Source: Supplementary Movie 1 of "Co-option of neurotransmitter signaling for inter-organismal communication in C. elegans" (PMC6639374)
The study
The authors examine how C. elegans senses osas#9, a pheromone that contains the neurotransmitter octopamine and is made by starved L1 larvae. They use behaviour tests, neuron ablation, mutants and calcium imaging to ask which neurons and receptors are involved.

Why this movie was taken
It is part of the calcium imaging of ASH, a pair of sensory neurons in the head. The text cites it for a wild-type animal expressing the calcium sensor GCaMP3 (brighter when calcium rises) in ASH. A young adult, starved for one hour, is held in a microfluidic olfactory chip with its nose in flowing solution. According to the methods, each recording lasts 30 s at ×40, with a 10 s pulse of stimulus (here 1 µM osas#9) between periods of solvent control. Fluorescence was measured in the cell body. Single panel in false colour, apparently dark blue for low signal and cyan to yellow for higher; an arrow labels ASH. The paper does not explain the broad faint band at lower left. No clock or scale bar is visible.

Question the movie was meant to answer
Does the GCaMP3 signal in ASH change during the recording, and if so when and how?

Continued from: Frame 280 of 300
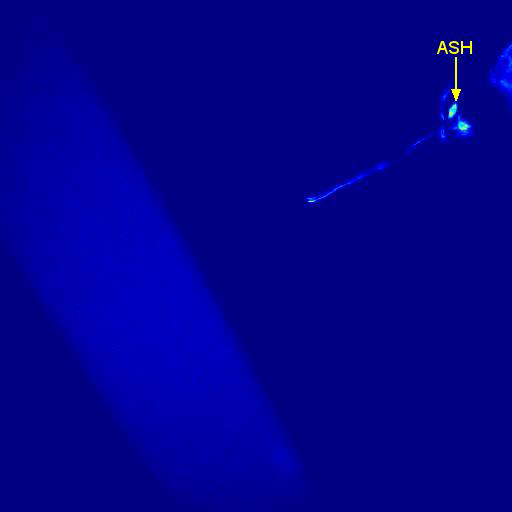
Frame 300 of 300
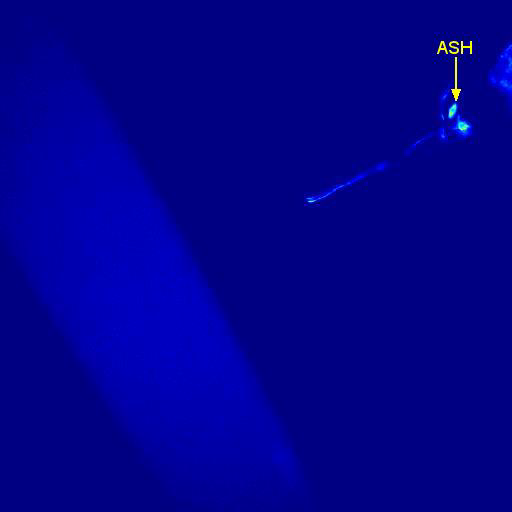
ASH stays near rest to the end of the recording, up to about 14.7 s after the probable return to solvent (if the movie spans 30 s). The very small lift of a moment earlier fades back over about a second in the soma, dendrite and looping process, and nothing larger follows. The neighbouring soma and dyed stream are steady, so calcium entry and removal probably remain close to balance.

Over the whole movie, ASH calcium was flat before the pulse, rose during it in two steps in soma, dendrite and probable axon, stayed high until its end, and then fell, first in the probable axon and last in the soma. This fits reversible detection of osas#9 with little lasting adaptation, although display saturation hid the true somatic peak and any modest somatic adaptation.

Steady solvent flow does not activate ASH, but the pulse used a different flow arrangement. A solvent-only switch would test that, and mutants defective in synaptic transmission would test whether ASH senses osas#9 directly.

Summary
ASH extends a dendrite to the nose, where its cilium samples outside fluid. In other work, chemical stimuli depolarise ASH, open voltage-gated calcium channels and promote backward escape. Here GCaMP3 reports the calcium step of that pathway. Times assume the movie spans 30 s.

ASH calcium was essentially flat for about 5 s. Dyed fluid swept the nose at 5.3 s (frame 53), probably marking the switch to osas#9, and the stimulus marker appeared at 5.6 s (frame 56). Somatic calcium first rose about 1.5 s after the sweep, climbed steeply to a shoulder at about 3.3 s, then climbed again until the soma sat at or near the display limit. The dendrite, one nose ending and the looping process, probably axon, rose with it. A second sweep at 15.3 s (frame 153) probably began the return to solvent; the marker went off at 16.1 s. Calcium fell first in the loop, within about half a second, then in the dendrite, and last in the soma, which was half recovered about 2.7 s after the switch and back at its starting level by about 24 s. Calcium entry probably outpaced pumping during the pulse, and removal dominated afterwards.

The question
Yes: GCaMP3 in ASH rises during the pulse and falls after it. Frames 1–57 show the baseline, frames 95 and 133 the rise, frame 152 the maintained signal, frames 157–204 the fall and frames 242–300 recovery. The neighbouring soma dims slightly as ASH brightens, and the head shifts by less than a pixel, so changing illumination or movement explains the response poorly. The movie answers clearly whether and when calcium changes. It answers "how" only partly, because saturation hides the somatic peak and any modest adaptation. One animal without a solvent-switch control cannot prove that osas#9, rather than changed flow, is the cause, or that ASH senses it directly.

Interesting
First, ASH responds late and in two steps: nothing for about 1.5 s, a fast rise, a shoulder of about 1 s, then a second climb shared by soma, dendrite and loop. Rising stimulus at the amphid pore, slow receptor signalling, or a second calcium source such as internal stores could explain this. The steps are fairly certain, their cause is not. Ciliary imaging with dye in the stimulus stream, and mutants in the IP3 receptor or the L-type channel EGL-19, would help separate these.

Second, the probable axon behaves differently from the soma. It peaks about 3 s after the sweep, dips, rises again, and falls within about half a second of the switch back, well before the soma. Faster clearance in a thin process or different calcium channels could explain this; the soma's display limit exaggerates the gap, but the unsaturated dendrite also lags. Confidence is moderate for the order and low for the cause. Synaptically targeted GCaMP with glutamate-release imaging would show whether output follows the axon or the soma.

Third, the neighbouring soma dims by about 12–15% and the second nose ending by about 35–40%, starting within about 1 s of the switch and never recovering. They are probably one other labelled neuron, perhaps ASI if the sra-6 promoter was used. Its calcium may fall when osas#9 arrives, or focus may have shifted slightly; the lack of recovery favours focus, with low confidence. A calcium-insensitive marker in the same cells and a solvent-only switch would decide.

